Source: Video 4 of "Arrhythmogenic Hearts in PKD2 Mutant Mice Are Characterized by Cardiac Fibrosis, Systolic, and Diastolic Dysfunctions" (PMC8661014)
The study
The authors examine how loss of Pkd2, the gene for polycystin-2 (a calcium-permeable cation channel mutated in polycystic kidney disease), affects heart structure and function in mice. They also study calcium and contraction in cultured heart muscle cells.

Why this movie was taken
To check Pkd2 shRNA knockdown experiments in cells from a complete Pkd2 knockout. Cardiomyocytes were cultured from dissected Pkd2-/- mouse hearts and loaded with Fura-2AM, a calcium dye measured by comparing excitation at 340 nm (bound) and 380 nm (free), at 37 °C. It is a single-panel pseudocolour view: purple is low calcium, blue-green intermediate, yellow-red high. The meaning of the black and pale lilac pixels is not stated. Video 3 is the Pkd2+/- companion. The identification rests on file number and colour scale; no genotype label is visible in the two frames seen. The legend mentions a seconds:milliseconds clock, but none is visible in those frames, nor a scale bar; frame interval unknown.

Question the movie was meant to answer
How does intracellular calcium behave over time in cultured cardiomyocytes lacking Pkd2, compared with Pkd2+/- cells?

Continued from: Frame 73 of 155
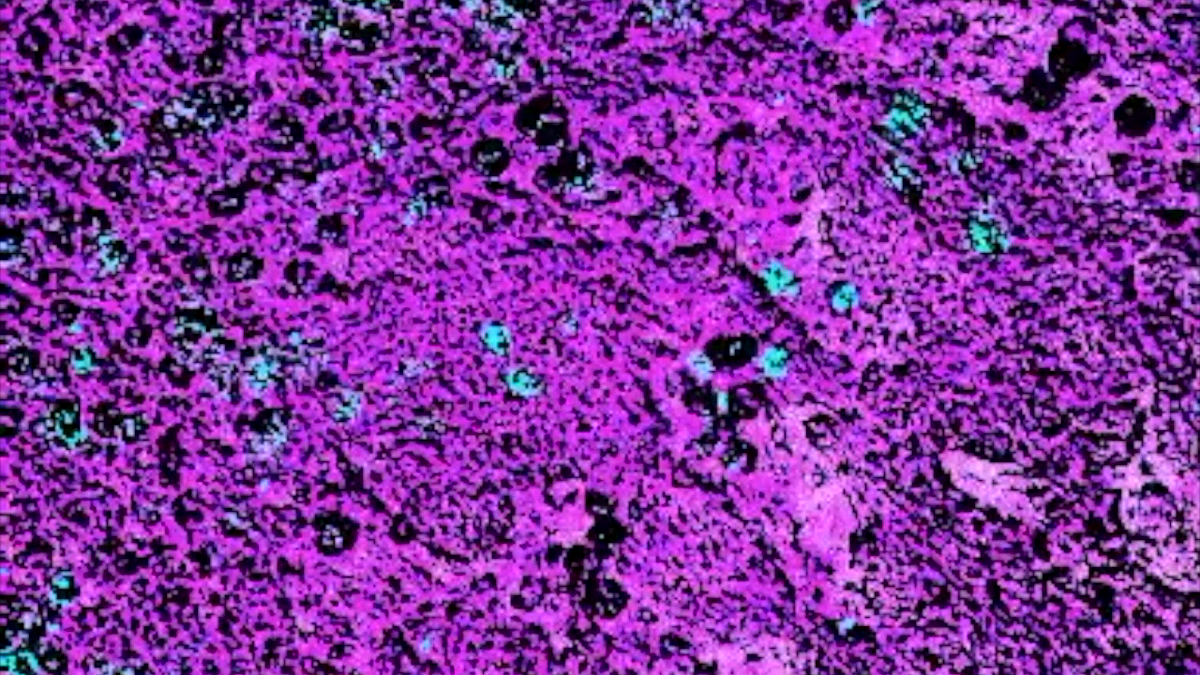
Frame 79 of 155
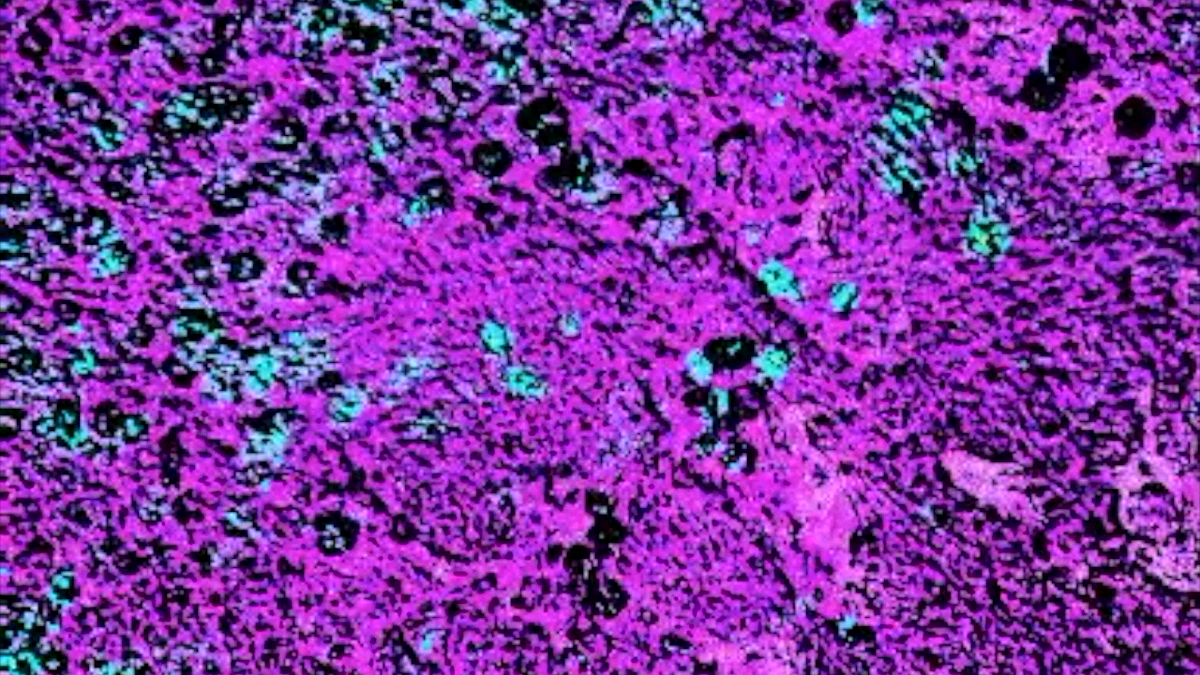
The culture fires again: cytosolic calcium rises together in the familiar responsive patches, probably as a shared action potential triggers another sarcoplasmic reticulum release. After the pause, cells presumed to lack polycystin-2 have now gone through release, removal and release again, so their stores apparently refill between beats. High and low images alternate as they did early on, but with one step per held image this may reflect sampling as much as rhythm.

This rise is smaller than the first one after the pause: intermediate signal covers roughly half as much of the culture. A beat that follows soon after a large release may find stores or ryanodine receptors not fully recovered, but the image may simply miss the peak. Smooth areas brighten slightly too, through out-of-focus light or small transients of their own.

The compact cells follow the beat. One gains specks in the higher range, and a neighbouring pair grows, its lower cell most clearly, becoming slightly drawn out as streaking returns. They therefore add a transient to a level that had not fully fallen. Motion between excitations may still exaggerate the rise in streaked patches.

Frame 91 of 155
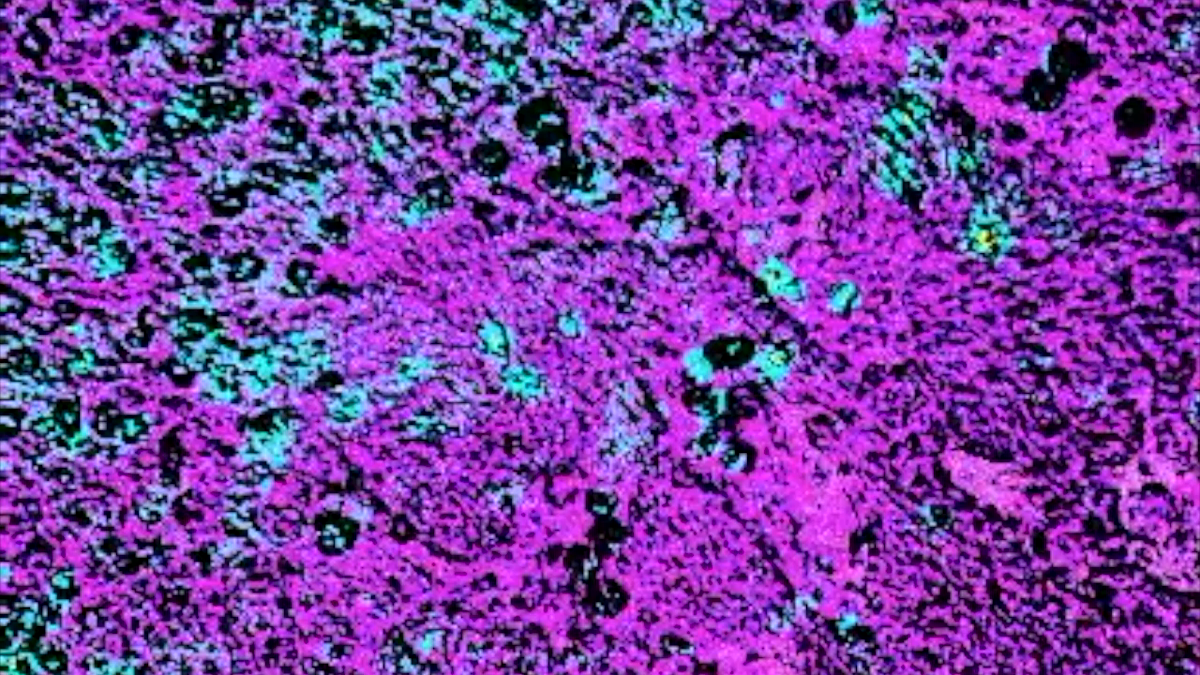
The culture relaxes once and then fires again, with a stronger apparent calcium rise than at frame 79. The responsive patches first thin to scattered intermediate pixels, presumably as SERCA and the sodium-calcium exchanger clear calcium. They then rebound in one step, spreading into neighbouring layer that had stayed low, and one compact cell reaches well into the higher range. Cells presumed to lack polycystin-2 therefore still vary upward after many beats, with no sign of stores running down.

Intermediate signal covers about twice the area it did at frame 79, yet rounded bodies on the active side are displaced no further than then. Greater motion therefore does not explain the stronger signal. In heart muscle calcium peaks before shortening does, so this image may fall earlier in the beat, nearer the calcium peak, rather than show a greater release. Streaking shows the cells are nevertheless moving.

The compact pair dims and shrinks during the fall and enlarges in the rise, in step with the small cell beside it, which fades and brightens more completely. The pair thus takes part in the beat from a higher between-beat level.

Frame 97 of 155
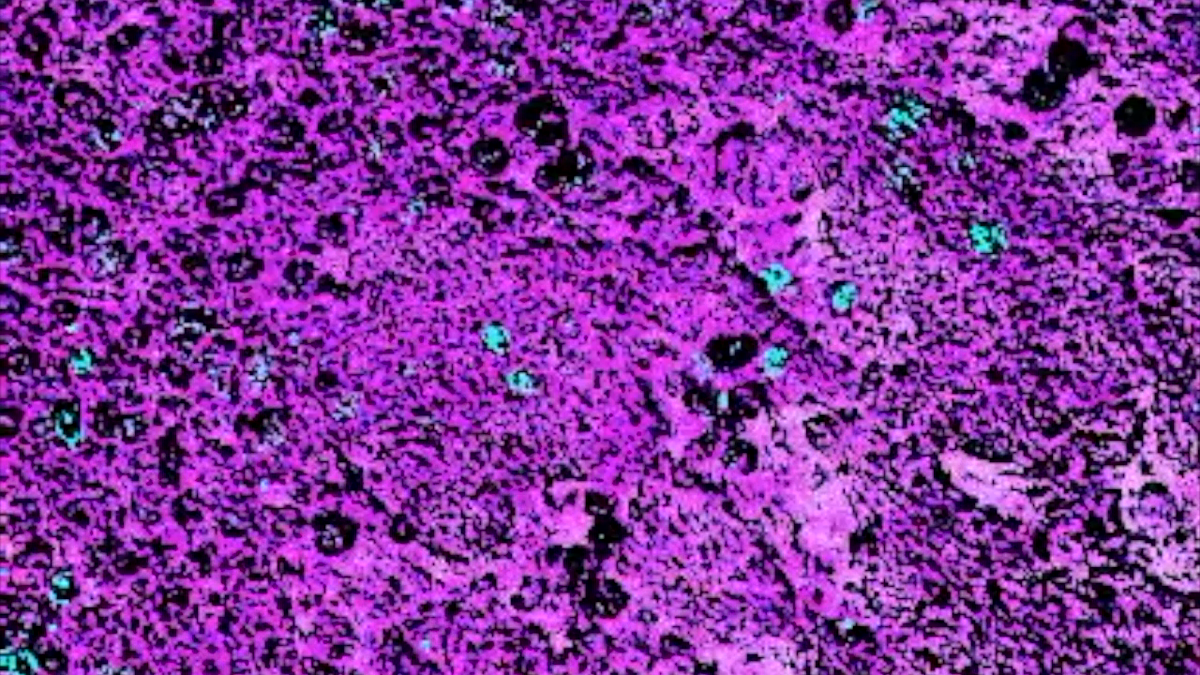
The culture relaxes from its strongest recent rise: cytosolic calcium falls across the responsive patches almost to the level of their surroundings, presumably as SERCA and the sodium-calcium exchanger clear it. The larger apparent rise has left no visible calcium overload, so cells presumed to lack polycystin-2 can still remove it, though how quickly remains unreadable.

Coarse streaking gives way to mostly directionless mottling as the cells come to rest. The compact pair stays intermediate but becomes smaller and rounder, and its lower cell loses most of its intermediate area. Stretch and motion probably account for some of its size during the beat, but so large a fall fits a real transient in that cell. The small cell beside the pair fades into the layer, and the cell that reached well into the higher range drops to intermediate.

Pale areas spread again in smooth regions, reversing their shrinkage during the rise. Out-of-focus light from beating neighbours could cause this, as could a small background offset, so it need not mean those regions have their own transients.

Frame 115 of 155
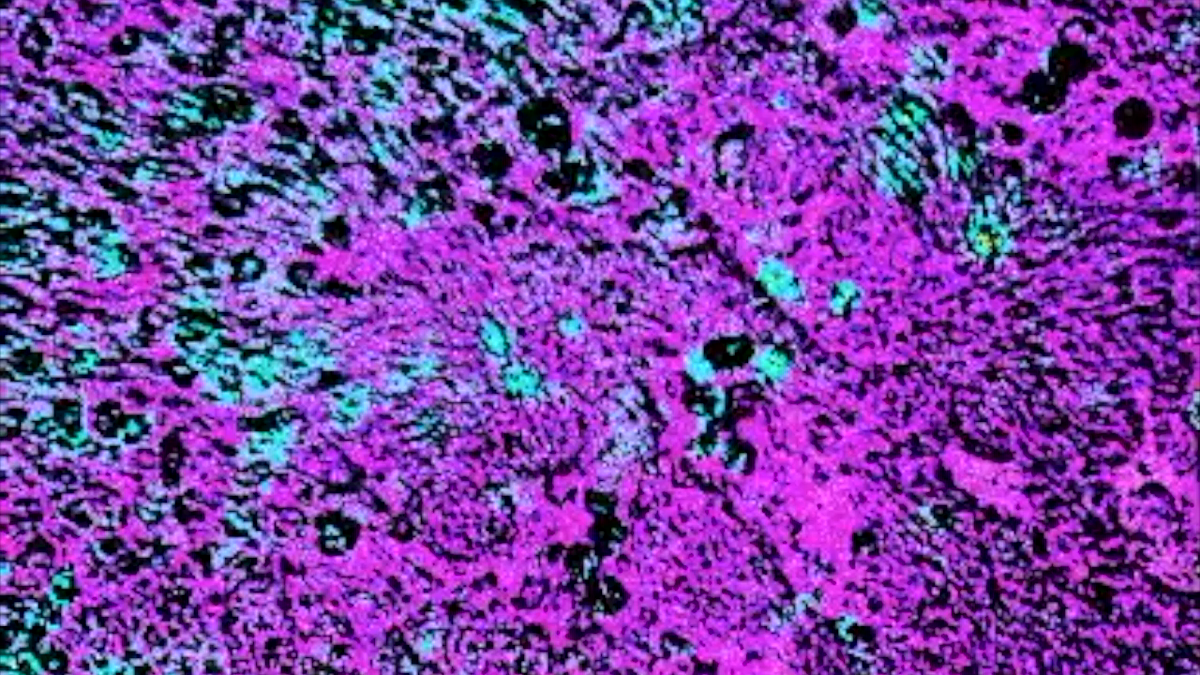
The culture pauses again and then fires strongly: apparent calcium sinks in two further steps below its usual between-beat level, then jumps in one step across the responsive patches, presumably through shared sarcoplasmic reticulum release. During the lull the patches lose nearly all intermediate signal, pale areas spread, and the tissue stays at its resting positions without streaking. As in the first pause, calcium without a new visible release probably drifts on down towards rest, so cells presumed to lack polycystin-2 finish clearing it when given time. Smooth areas follow, so out-of-focus light or an offset may contribute, and beats between images could be missed.

The next rise is broad, with one compact cell reaching the higher range. Heart muscle often releases more calcium after rest because its stores and release channels recover, but the signal here is barely above that at frame 91, inside a run of beats, so this image does not show a clear post-pause boost. Rounded bodies on the active side are, however, displaced further than in any earlier beat, which fits a forceful contraction.

The compact pair's lower cell almost fades out, then returns enlarged and drawn out, a large beat-linked change. Motion may inflate part of it.

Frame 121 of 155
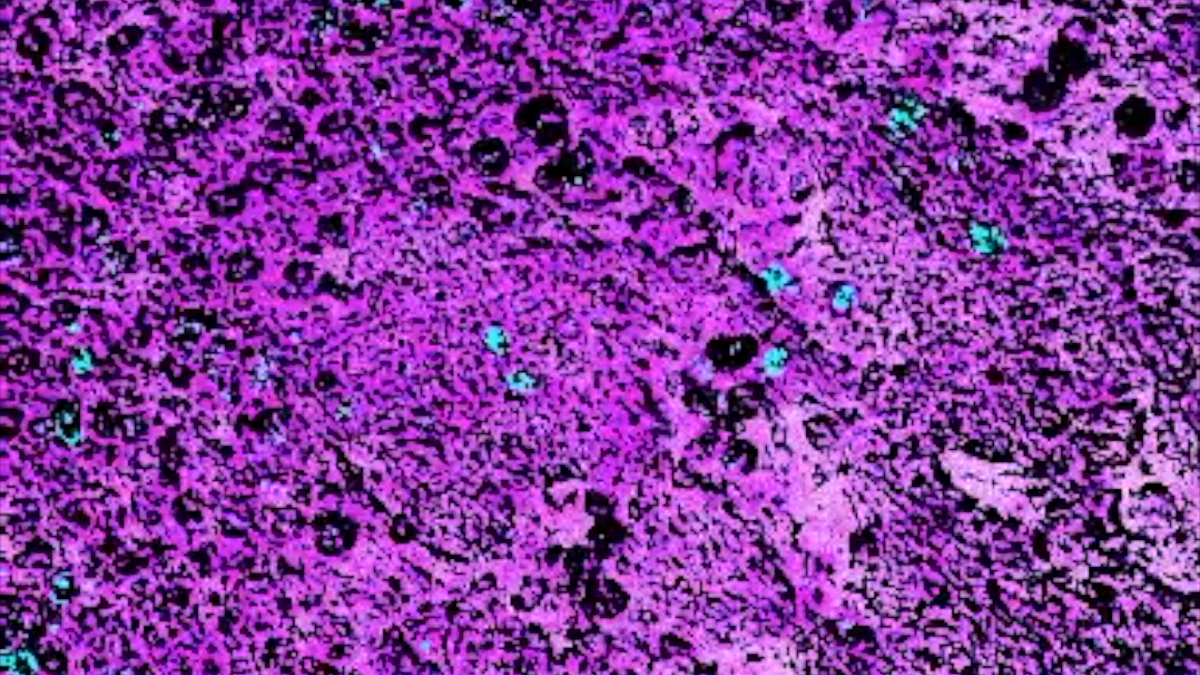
The culture relaxes from its strong post-pause beat: cytosolic calcium falls across the responsive patches nearly to the level of their surroundings, presumably as SERCA and the sodium-calcium exchanger clear it. Even this large apparent rise leaves no widespread high calcium behind in cells presumed to lack polycystin-2, although the held images again hide how fast it cleared.

The oriented streaking gives way to directionless mottling as the cells stop shortening. One broad striped patch shrinks to a compact intermediate spot, so motion between excitations probably spread that cell's apparent signal well beyond its body.

Several compact cells stay intermediate, and the one that reached the higher range drops back to join them. The compact pair rounds up, and its lower cell dims but remains distinct. It had nearly vanished in the preceding lull, so that lull looks deeper than this post-beat state. Pale areas spread in the smooth regions, where out-of-focus light or an offset remains possible.

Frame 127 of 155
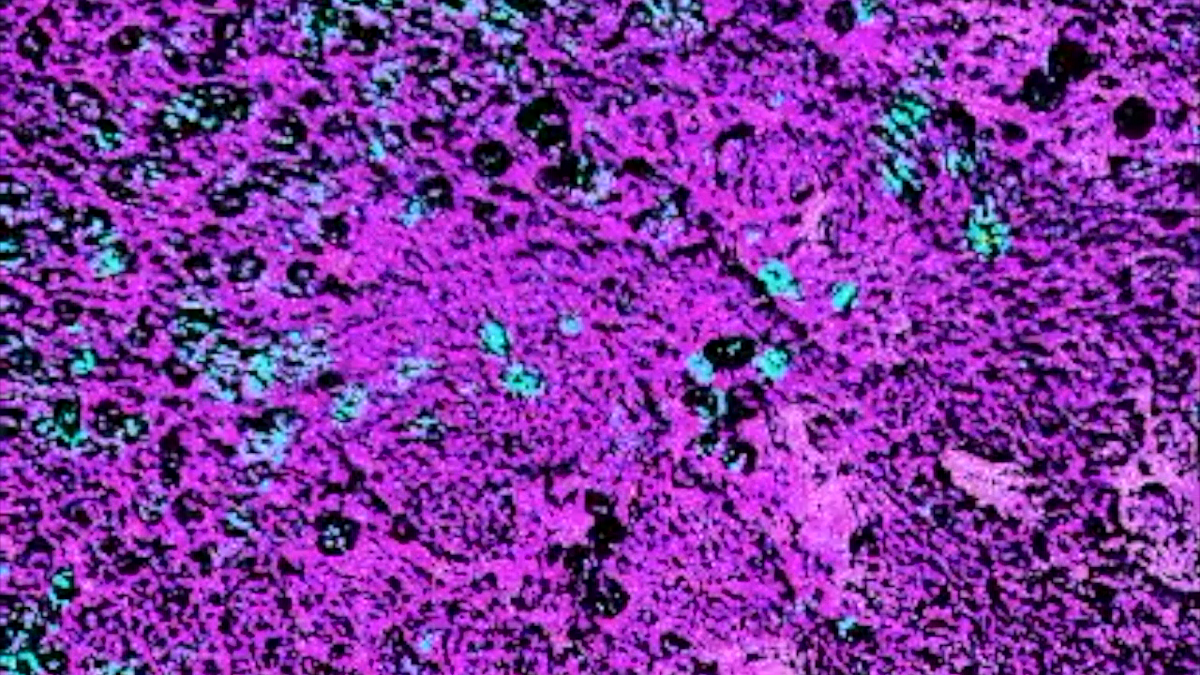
The culture fires again without a deeper lull first: cytosolic calcium rises together in the familiar responsive patches, probably as a shared action potential triggers sarcoplasmic reticulum release. This is the weakest rise so far, covering only about a third of the intermediate area of the last one. As at frame 79, the smaller signal comes one step after a strong beat that followed a pause, so stores or release channels may not have recovered fully; an image taken away from the peak would look the same. Cells presumed to lack polycystin-2 still cycle calcium late in the recording.

Oriented streaks return over the same active side, rounded bodies there shift again, and the striped patch that had shrunk to a compact spot spreads out. That cell's surroundings probably shorten along the same axis each beat, so motion between excitations again exaggerates its signal. The smoother layer around the compact pair fills in with readable low-range signal. Some direction appears in its texture as well, so motion, out-of-focus light and a small real transient all remain possible there.

The pair's lower cell enlarges and the small cell beside it reappears, supporting beat-linked signals in both. The single-step rise still hides its speed.

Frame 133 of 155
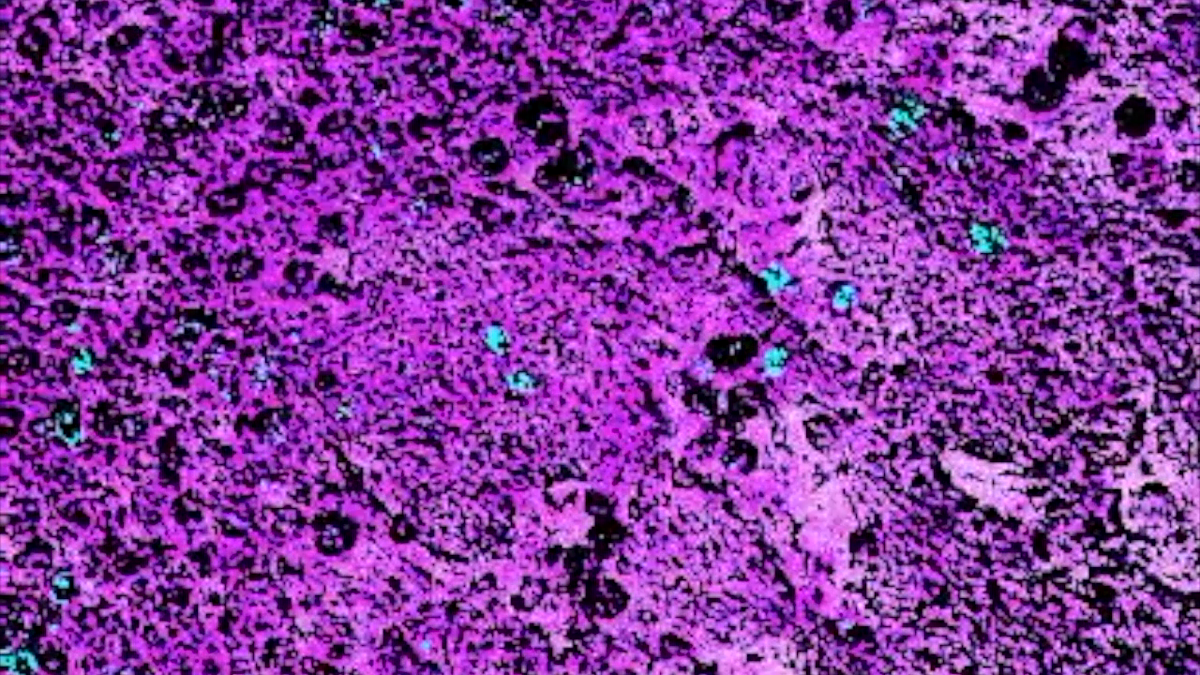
The culture relaxes from this beat: cytosolic calcium falls across the responsive patches until they nearly match their surroundings, presumably as SERCA and the sodium-calcium exchanger clear it. Release and removal therefore still alternate late in the recording in cells presumed to lack polycystin-2, though the single-step fall again hides clearance speed.

The smoother layer around the compact pair breaks up into unreadable and pale pixels, undoing its fill-in during the rise. The change follows the beat, but its texture also loses direction, so motion and out-of-focus light from beating neighbours remain as likely as a small transient there.

Individual cells recover differently. Two cells flank one dark rounded body: one loses its intermediate signal, while the other shrinks but keeps part of it. The compact pair shrinks but stays intermediate, and the small cell beside it disappears into the layer. The cells that stay intermediate also fell much further in the pauses, so they probably need longer to clear calcium or simply start from a higher apparent level. The striped patch again contracts to a compact spot as motion eases.

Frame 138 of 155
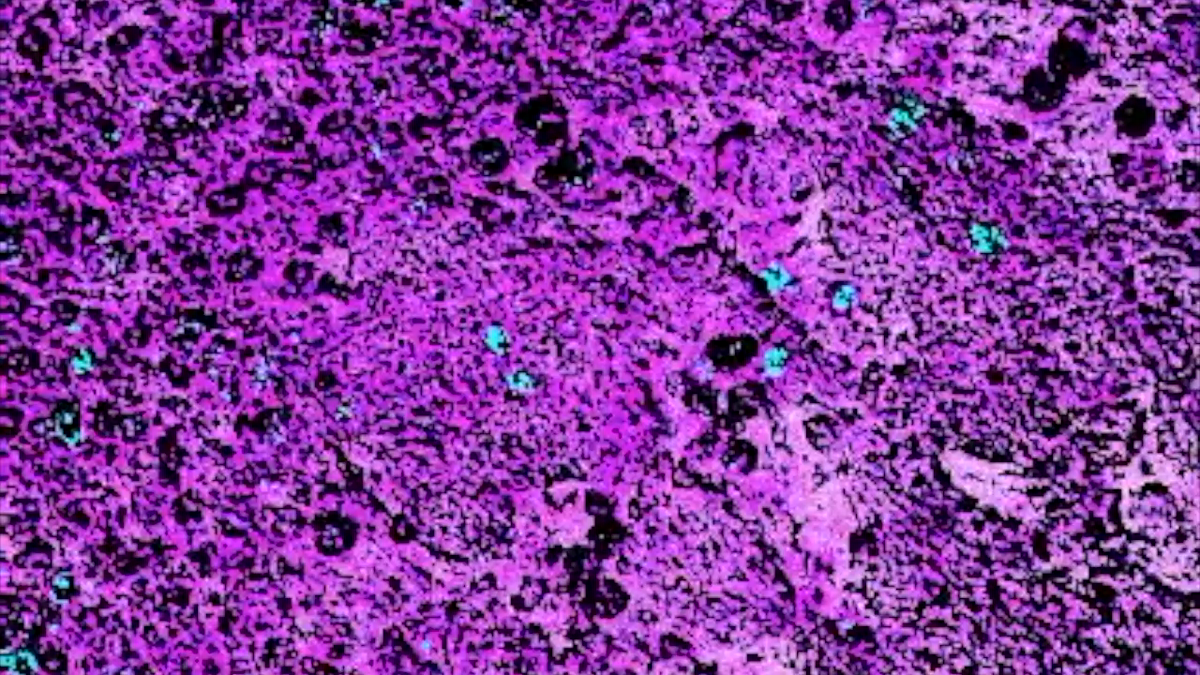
The culture shows no new calcium event: it stays in the low state reached after the last beat. The responsive patches remain close to their surroundings, the compact cells keep the same intermediate signal, and no oriented streaking returns to suggest shortening.

This is weak evidence for a true rest. Even the fine speckle within single cells repeats almost exactly, whereas living cells measured afresh should show new noise, so this is probably one ratio measurement held on display. The persistent signal in the compact cells therefore adds no independent support for raised resting calcium or slow clearance. Nor can the hold show how long cells presumed to lack polycystin-2 stay relaxed, or whether they fired in between.

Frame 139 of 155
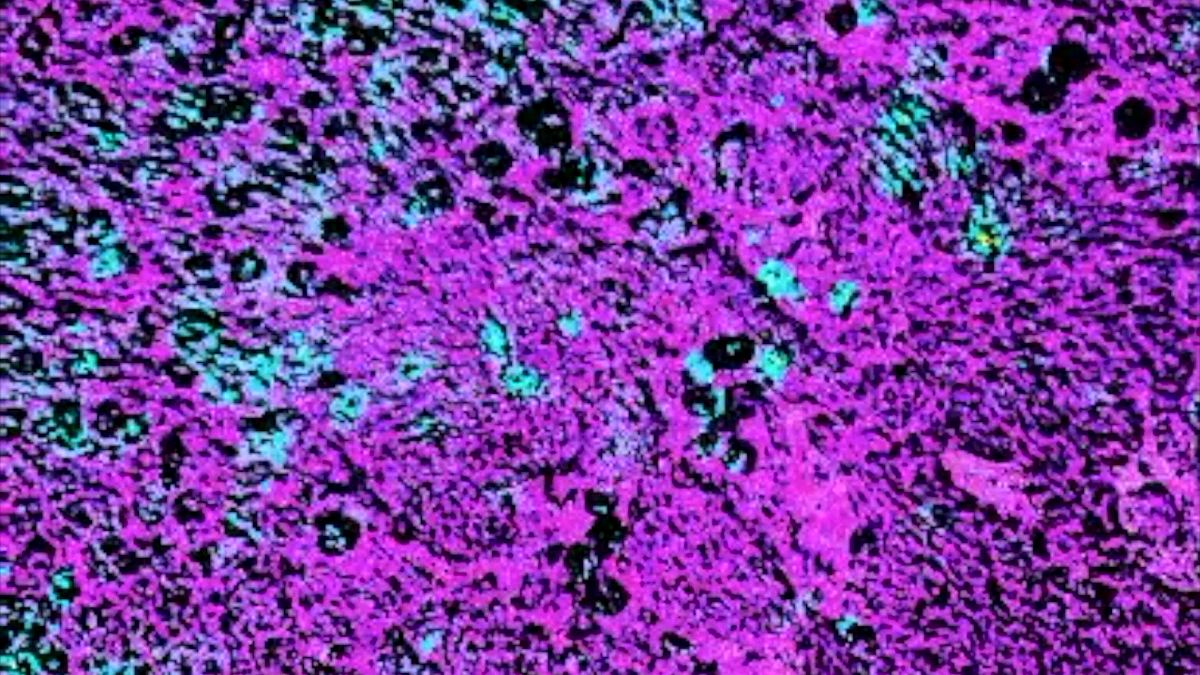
The culture fires again: cytosolic calcium rises across the familiar responsive patches between two consecutive movie frames, probably as a shared action potential triggers sarcoplasmic reticulum release. No wavefront is caught crossing the layer, which fits tightly coupled cells, although held images could hide a travelling wave. Cells presumed to lack polycystin-2 thus still release calcium near the end of the recording, and one compact cell reaches the higher range.

Around the dark rounded body, the flanking cell that faded after the last beat brightens again, and its partner, already intermediate, roughly doubles its intermediate area. Both cells therefore beat; they differ in how far they fall in between.

Oriented streaking returns on the active side, rounded bodies there shift from their resting positions, and some gain signal at one edge, as expected if contracting neighbours move them between excitations. The smoother layer around the compact pair fills in, but its texture becomes directional too, so a real transient there cannot be separated from motion or out-of-focus light.

